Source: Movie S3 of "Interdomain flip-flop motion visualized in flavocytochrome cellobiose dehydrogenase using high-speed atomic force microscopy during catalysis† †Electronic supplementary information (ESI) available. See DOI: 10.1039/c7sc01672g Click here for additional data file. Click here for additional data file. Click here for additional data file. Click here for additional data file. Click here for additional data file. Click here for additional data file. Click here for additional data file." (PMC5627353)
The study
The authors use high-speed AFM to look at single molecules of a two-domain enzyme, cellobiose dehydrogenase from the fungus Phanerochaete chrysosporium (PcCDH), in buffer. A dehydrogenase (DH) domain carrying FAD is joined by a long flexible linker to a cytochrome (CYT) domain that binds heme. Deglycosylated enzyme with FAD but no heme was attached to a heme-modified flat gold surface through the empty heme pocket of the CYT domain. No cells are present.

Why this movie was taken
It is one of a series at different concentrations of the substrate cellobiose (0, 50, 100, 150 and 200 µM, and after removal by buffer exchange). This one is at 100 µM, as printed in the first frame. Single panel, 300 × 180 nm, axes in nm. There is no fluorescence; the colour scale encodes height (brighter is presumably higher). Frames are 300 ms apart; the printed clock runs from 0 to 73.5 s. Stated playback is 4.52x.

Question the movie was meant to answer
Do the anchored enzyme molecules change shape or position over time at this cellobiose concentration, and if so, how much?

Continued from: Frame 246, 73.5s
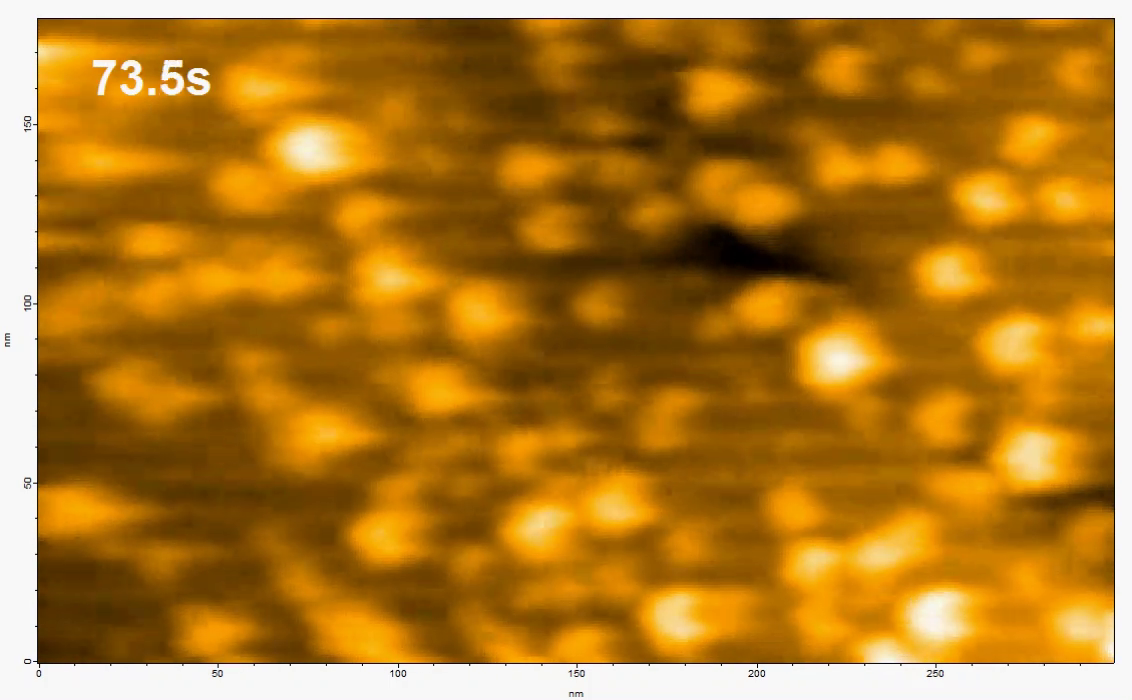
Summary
PcCDH oxidises cellobiose at FAD in its DH domain. A flexible linker normally lets CYT approach DH, take an electron and carry it away [PMC4507011]. Here CYT should be held by surface heme, leaving DH free to swing.

With 100 µM cellobiose present throughout, most enzymes keep their places relative to neighbours from 0 to 73.5 s, while the whole field drifts about 10 nm. Three kinds of change occur in a minority. Two low molecules on the left reshape around sites that stay occupied. One shows two lobes at 32.4 s, loses the upper one by 35.4 s, streaks to opposite sides at 51 and 60.3 s, and ends elongated. The other, fairly steady from 9 to about 25 s, then streaks to the end, resting at two places about 10 nm apart. Second, two bare patches are visited repeatedly. One, right of a tall enzyme in the lower left, holds a molecule at 9.0–10.5, 13.5–14.4 and 17.4–19.2 s, then shows only streaks. The other, below the tallest enzyme near the pit, is visited mainly at 38.4–40.8 and 48.9–51 s. Third, one lobe of a tall rod-like particle drops abruptly at 51.6–52.2 s and stays low. DH swinging about fixed CYT probably explains the first kind. Loose enzymes binding and leaving fit the second better, because no foot is visible between visits. Tip forces could contribute to all three.

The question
The movie answers this partly. Some anchored molecules do change shape or position at 100 µM cellobiose, reversibly and by roughly 9–13 nm, while most do not visibly move. The clearest evidence is the two-lobed state at 32.4 s and its loss by 35.4 s, the opposite streaks at 51 and 60.3 s, and the other molecule's two resting places from 60.3 to 73.5 s. Molecules faster than the scan leave only streaks, so their true range is uncertain.

The companion movies add a comparison. Strong frame-to-frame height changes cover about 8, 10, 40, 171 and 236 of every 10,000 image points at 0, 50, 100, 150 and 200 µM, and about 4 after buffer exchange. Motion therefore increases with cellobiose and is low again after its removal, with 100 µM in between. This supports a substrate effect without proving it: each condition is one field, and scan noise on bare surface also rises, from about 2% of particle height at 0 µM to 3.5% at 100 µM and 5% at 150–200 µM. The 0 µM movie also contains brief visits to a bare patch and a lasting loss of height by a tall particle, so those events do not require cellobiose. The movie cannot identify the moving part as DH.

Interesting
1. Motion rises unevenly with cellobiose, with the largest step between 100 and 150 µM. Substrate turnover might free DH from CYT or the surface. For related CDHs, a bound inhibitor instead reduces the range of conformations in solution [PMC4507011], so turnover may matter more than binding. Confidence is moderate for the trend and low for the cause. Repeated fields at fixed tip force, with an inhibitor or a redox-dead DH, would test it.

2. Two bare patches are visited again and again, for up to about 2 s, with nothing detectable between. They may be exposed heme or defects that capture loosely held enzyme, or feet too low to see. Confidence is high for the visits and low for their cause. Rinsing away free enzyme, or changing heme density, would separate these.

3. The upper lobe of the rod-like particle loses roughly 40% of its displayed height within about half a second, flaring first, while lobe spacing stays near 11 nm. A stacked enzyme may have been removed, or a domain may have folded down. Confidence is high for the drop and low for the explanation. Counting such drops at different tip forces, and in cross-linked enzyme, would help.

